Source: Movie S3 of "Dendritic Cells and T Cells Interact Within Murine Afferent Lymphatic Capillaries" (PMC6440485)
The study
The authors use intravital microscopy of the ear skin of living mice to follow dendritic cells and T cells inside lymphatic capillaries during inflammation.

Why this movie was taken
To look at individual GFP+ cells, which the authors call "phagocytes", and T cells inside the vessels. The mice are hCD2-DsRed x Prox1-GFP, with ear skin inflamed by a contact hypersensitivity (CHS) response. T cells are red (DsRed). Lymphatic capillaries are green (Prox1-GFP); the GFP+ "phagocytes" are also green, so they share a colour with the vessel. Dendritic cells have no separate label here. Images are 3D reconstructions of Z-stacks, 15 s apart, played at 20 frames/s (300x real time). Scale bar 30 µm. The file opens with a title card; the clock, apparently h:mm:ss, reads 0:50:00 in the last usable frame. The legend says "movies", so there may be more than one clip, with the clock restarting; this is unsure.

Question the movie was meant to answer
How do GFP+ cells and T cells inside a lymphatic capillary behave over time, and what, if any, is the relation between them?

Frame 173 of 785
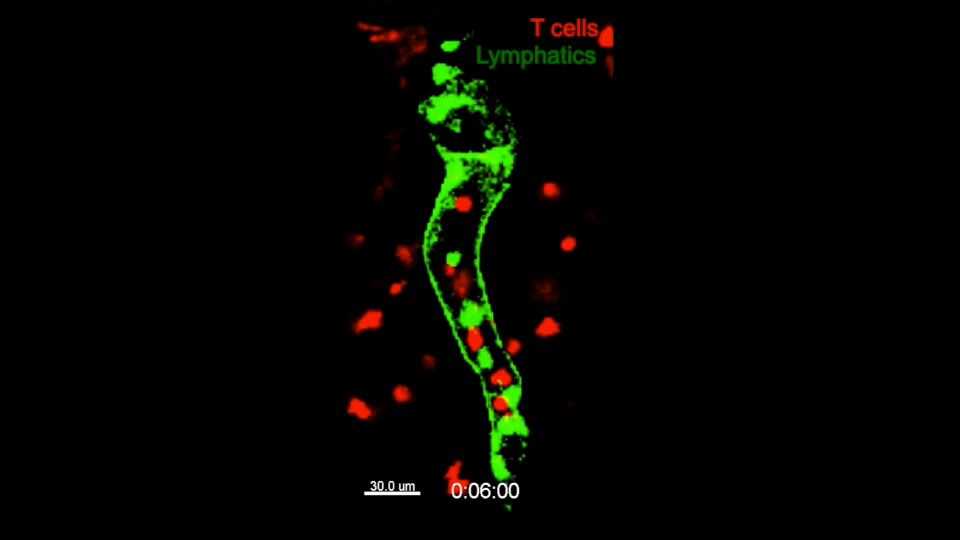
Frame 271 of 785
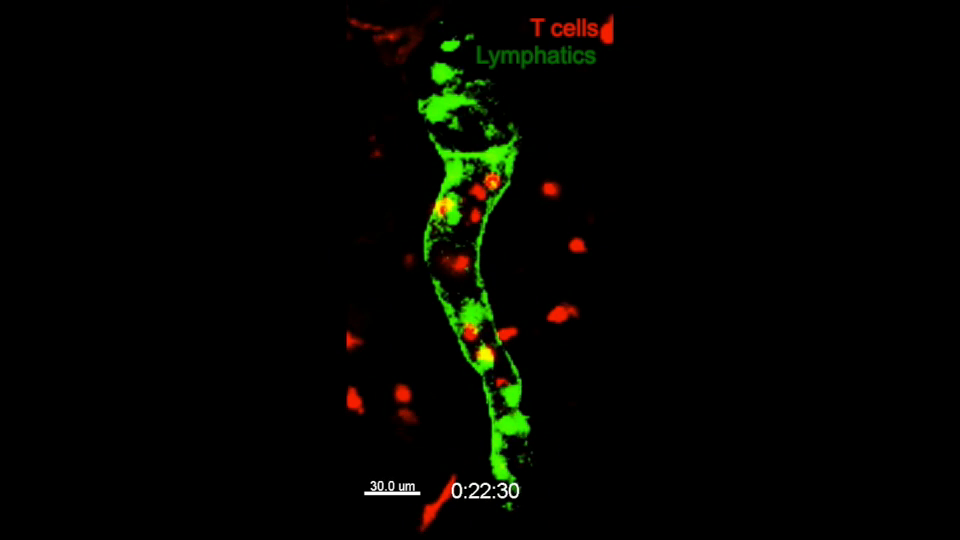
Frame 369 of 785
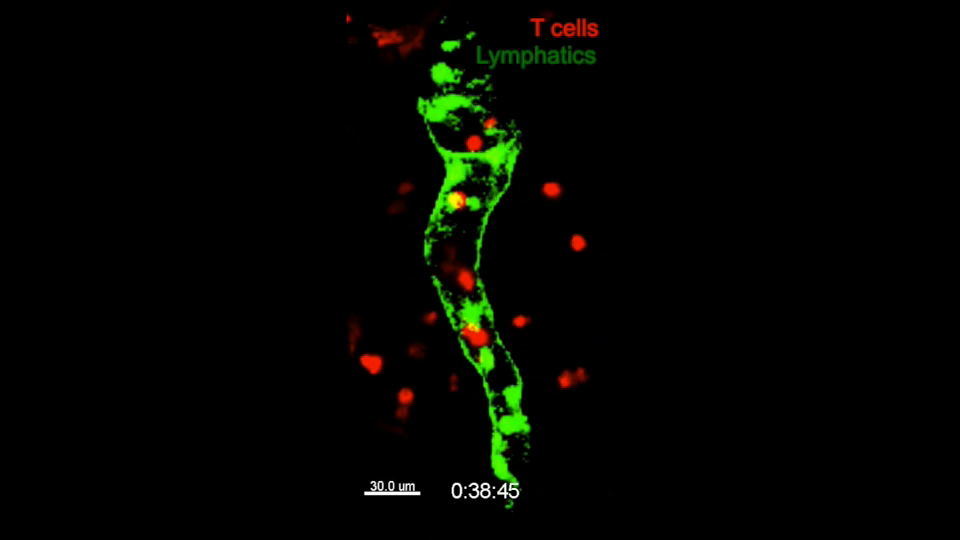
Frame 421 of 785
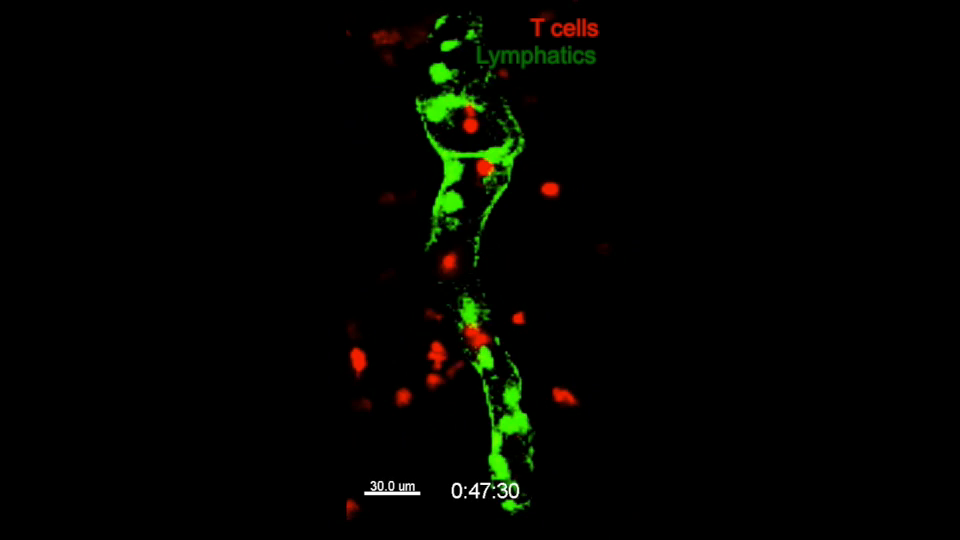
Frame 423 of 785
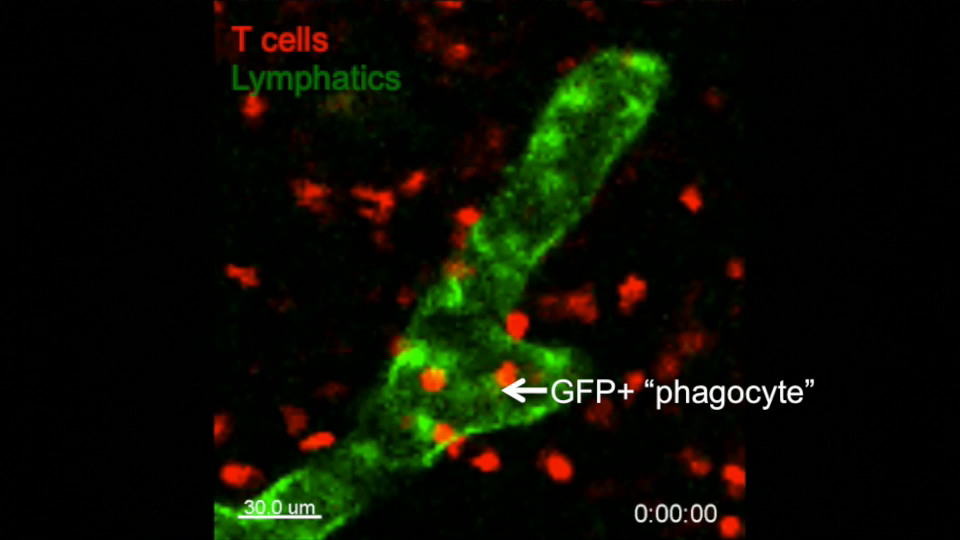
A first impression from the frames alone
A T cell beside a fixed GFP+ body seems to shrink to a small DsRed+ remnant: possible fragmentation or engulfment. Frames show a full-sized T cell against this body at 14:45, a T cell with a smaller DsRed+ piece at 18:45, only a small piece at 22:30, faint overlapping signal on the body at 26:00, and tiny DsRed+ dots at 29:45 and 33:30. No T cell is seen at this body from 37:30. Clearance of dying cells by phagocytes is well established and would leave such remnants. That this happened here is inference. The T cell may simply have left the imaged depth or crawled away, and the dots may belong to other cells. It matters because this sequence bears on whether the fixed bodies are phagocytes at all.

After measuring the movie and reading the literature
T cell leaves intact; small red body follows
The one T cell thought to be breaking up beside a fixed green cell crawls away at full size, and the small red "remnant" is a separate moving red body, probably one already in the vessel before, that also leaves.

The first reader saw a T cell beside a wall-attached green cell apparently dwindle to a small red remnant, raising the possibility that the green cell was eating it. The stills were read correctly; the story joining them is not supported. Raw slices, a nuclear label and a death marker are missing, so the nature of the small body cannot be tested, and this is one event in one capillary.

Frame by frame, the T cell climbs past a thin green strand beside the body between about 15:00 and 18:45, rounds up and moves on to the next green body. Its projected area was 235±14 px before the small body met it and 257±12 px after they parted. An earlier T cell also passed this body whole, so 2 of 2 followed T cells did.

The small red object is probably a second thing. A body of that size is visible within the first minute below the lowest green body; a red spot then crosses that body and comes to rest against the T cell's lower pole at about 6 min. While they touch, the combined area is 305±20 px, against 309 px for the parts beforehand and 342 px afterwards. The balance is therefore loose, but nothing is lost. Other dim dots appear nearby, so it remains possible that the piece is a tail pinched from this T cell. Either way the T cell departs at full size.

The small body then goes through the same gap, moves round the green body, where it appears yellow and its measured area dips to 48-60 px, recovers to 84-97 px, and leaves upward. Its path is about 76 µm, jitter included, in 16 min; a stationary T cell barely moves by the same measure. The overlap at 26:00 is transient, with no permanent uptake seen.

The sequence gives no support for calling this fixed body a phagocyte of T cells, although it cannot show that it is not one.

A projection cannot separate a cell piece from a small lymphocyte or a T cell partly beyond the rendered depth. Outside the vessel, one other small red body separates from and rejoins a T cell far from any green body.

The paper shows this capillary only to 12 min, following another green cell, and does not mention T-cell debris. The nearest opened relative is motile anuclear neutrophil pieces in lung capillaries, a resemblance only. As reported, the finding is ordinary T-cell crawling plus one unidentified small red body.

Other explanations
1. Fragmentation or engulfment of this T cell by the fixed body: about 3%. For: a small piece remains, and red overlaps green for about 3 min (frames 277-291). Against: the T cell leaves at full size, and the small body re-emerges and crawls off.

2. The piece is this T cell's own tail, pinched off at 16:45-18:45: about 15%. For: red strands join the two at frames 241-245, and the dim dot at frames 177-185 could be the earlier small body going elsewhere. Against: a red spot arrives at frames 161-173 and the joined area rises from 235 to 305; the T cell does not lose area.

3. Identity of the small body, whichever its origin: a T cell clipped by depth, about 35%. For: other T cells fade with depth. Against: its area stays near 75-85 px away from green while it moves around the body; smallest of 22 long tracks at threshold 70 (20 µm² against 40-147), though not unique at threshold 100.

4. A T-cell-derived piece: about 40%. For: stable size, two-lobed shape, 1 second example in tissue. Against: no nuclear or membrane label.

5. A small or dim whole lymphocyte or other DsRed+ cell: about 25%.

6. Noise, bleed-through or splice: under 2%.

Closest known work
- PMC6440485 (source, opened): same movie; T cells crawl and arrest in the lumen, which covers the T cell leaving. The small body is not described.
- PMC13419584 (opened, passages): nearest opened paper on small bodies. Motile anuclear neutrophil pieces in lung capillaries, 0.12 µm/s. Same: a small motile body in a narrow vessel, if ours is a piece. Different: neutrophils, blood capillaries, nuclear label.
- PMC13105093, PMC10431918, PMC4490561, PMC11473597 (not opened; search openings only): neutrophil cytoplasts, uropod detachment, beads-on-a-string apoptotic bodies, migrasomes. Leads only.
What is left as new: one unidentified small DsRed+ body moving in a lymphatic capillary; no claim beyond that.

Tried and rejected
- Engulfment: rejected by the exit of the intact T cell and the small body's re-emergence.
- Splices or repeats: frame differences are even.
- Counting small red objects as fragments: rejected; the histogram is dominated by dim objects, and two 68 px tracks in clip 2 sit at the fixed label position, probably lettering.
- Video 2 as a repeat: small objects are dim or adjoin whole cells, depth unknown.
- Following the small body after frame 349: identity lost.

